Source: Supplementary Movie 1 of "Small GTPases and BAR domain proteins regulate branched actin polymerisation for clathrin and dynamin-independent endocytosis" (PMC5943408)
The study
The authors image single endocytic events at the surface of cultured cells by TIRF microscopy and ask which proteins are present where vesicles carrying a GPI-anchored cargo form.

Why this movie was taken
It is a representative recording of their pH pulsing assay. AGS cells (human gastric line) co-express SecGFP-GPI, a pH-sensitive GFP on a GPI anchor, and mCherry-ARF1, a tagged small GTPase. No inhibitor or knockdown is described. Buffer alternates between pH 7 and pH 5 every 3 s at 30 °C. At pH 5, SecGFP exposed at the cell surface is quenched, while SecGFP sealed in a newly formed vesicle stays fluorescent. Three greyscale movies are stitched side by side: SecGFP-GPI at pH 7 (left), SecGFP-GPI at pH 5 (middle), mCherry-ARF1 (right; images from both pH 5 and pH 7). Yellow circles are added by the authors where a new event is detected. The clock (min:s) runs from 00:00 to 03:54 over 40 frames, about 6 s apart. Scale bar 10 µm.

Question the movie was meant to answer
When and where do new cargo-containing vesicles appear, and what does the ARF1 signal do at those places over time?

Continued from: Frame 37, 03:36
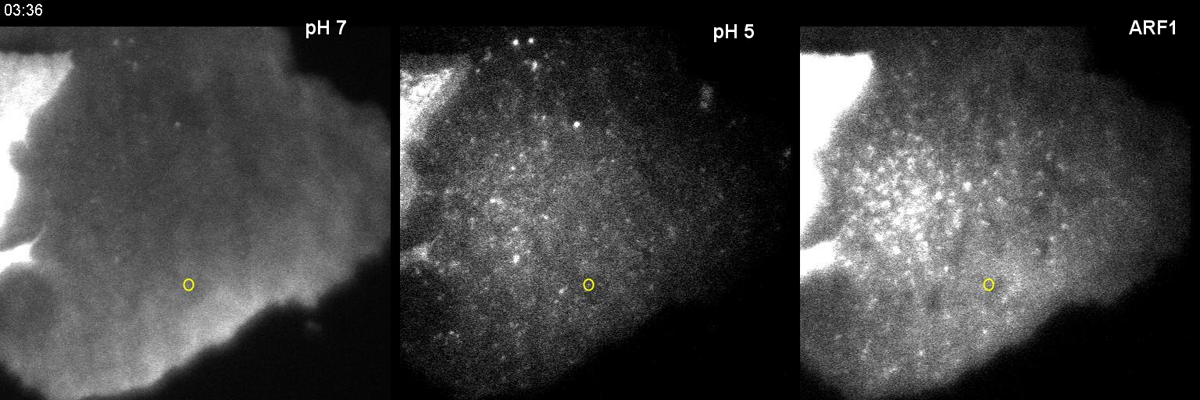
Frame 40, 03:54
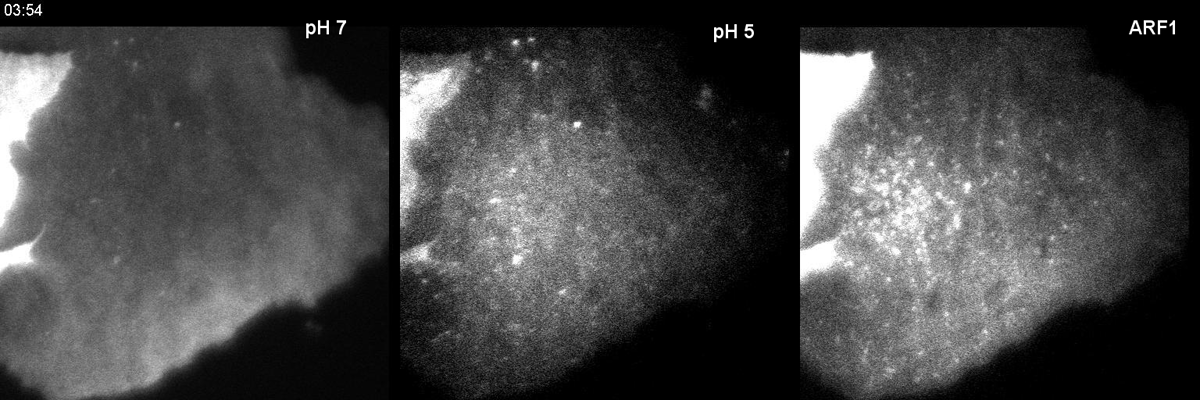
The cell yields no circled carrier in the last three pulse cycles, but this probably does not mean uptake has stopped. Confirming a faint vesicle probably requires pulses before and after it appears, which could also explain why the first circle came only at 00:18.

At 03:54 haze rises beneath the cell's middle at pH 5 and the neighbour brightens too, as at 01:42 and 02:30, so surface SecGFP-GPI was probably quenched incompletely. Faint protected puncta sink into this background, while the compartment below the central patch stays bright and in place, suggesting a lasting endosome rather than a passing carrier. The 03:36 carrier leaves no distinct spot.

ARF1 keeps its central patch and scattered spots, with no clear late recruitment at the 03:36 site. Overall, small carriers form across the footprint and ARF1 overlaps some. Aligned in time, the circled sites gain protected cargo abruptly and lose most of it within about 24 s, but their mean ARF1 shows no clear rise and fall around closure. Where overlap is strongest, at 02:30, the ARF1 spot was there long beforehand; at the marginal 00:48 site it appeared around closure and stayed for about a minute. Other work on this pathway places ARF1 and its activator among the first arrivals at nascent sites [PMC6357988]; this one cell neither confirms nor excludes that.

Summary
The cell carries lipid-anchored SecGFP-GPI on its outer surface and seals small portions into carriers. Acid quenches exposed cargo but spares cargo already closed off, so a new spot at pH 5 reports probable closure. Protected compartments already exist at 00:00. From the first circle at 00:18 to the last at 03:36, the authors mark 43 events, none to three per 6 s cycle, scattered from the neighbour's edge to the free margin. Most carriers hold only faint cargo and arise without a visible cargo patch at pH 7. On average their cargo appears within one cycle and most is lost from view within about 24 s. Older compartments persist, and some central ones change shape like tubular endosomes. ARF1 keeps a dense central patch, probably partly Golgi or endosomal, with smaller spots that often last for minutes. Surface SecGFP at pH 7 falls mainly in steps, in the first cycle and at 01:42 and 02:48, and holds steady from 00:48 to 01:30; this points to buffer exchange or imaging more than steady bleaching. Central pH 5 haze rises at 01:42, stays raised for about a minute, and peaks again at 02:30 and 03:54, probably through incomplete quenching.

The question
The movie partly answers it. When and where are fairly clear: circled carriers appear from 00:18 to 03:36, each timed to about 6 s, without an obvious fixed hotspot, though two pairs of events lie within about 0.5 µm of each other. Closure itself is inferred, since a vesicle rising into the evanescent field could look similar. ARF1's behaviour is not settled. It overlaps some events, but the brightest overlap, at 02:30, is with a spot present since early in the movie that outlasts the cargo and halves at 02:48. At 01:42 ARF1 was nearby for about three cycles beforehand; at the marginal 00:48 site it appeared around closure, peaked near 01:00 and lasted about a minute. Many sites show none. Across the 40 events clear of the neighbour's glare, cargo rises sharply at the circle, whereas mean ARF1 shows no significant peak, and a clear ARF1 spot occurs at about 18%, against about 11% at nearby random positions, within chance. A weak or brief recruitment in a subset would be missed in one cell; many cells are needed.

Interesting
1. The bright protected cluster beyond the neighbour's upper corner holds its position from 00:00 to 03:54, without matching bright ARF1 spots. It could be tethered endosomes or cargo trapped at a cell contact. The persistence is clear; the identity is uncertain. Endosome markers, a membrane-impermeant quencher and bafilomycin could separate these options.

2. Circled events fall from 22 in the 14 cycles ending at 01:42 to 13 in the 14 ending at 03:36, a difference that could be chance. The number of detectable protected puncta falls by roughly 40% over the same period, so dimmer cargo could simply hide carriers. Repeated acid or light might also slow uptake, but I have low confidence in real slowing. Fewer pulses, lower illumination and added simulated vesicles would test this.

3. A compartment below the central patch stands out by 03:30 and remains bright at 03:54, also faintly visible at pH 7. It may be an endosome gaining cargo or moving toward the coverslip. Its persistence is fairly certain, its cause is not. Multi-angle TIRF with Rab5 or EEA1 could distinguish fusion from movement.

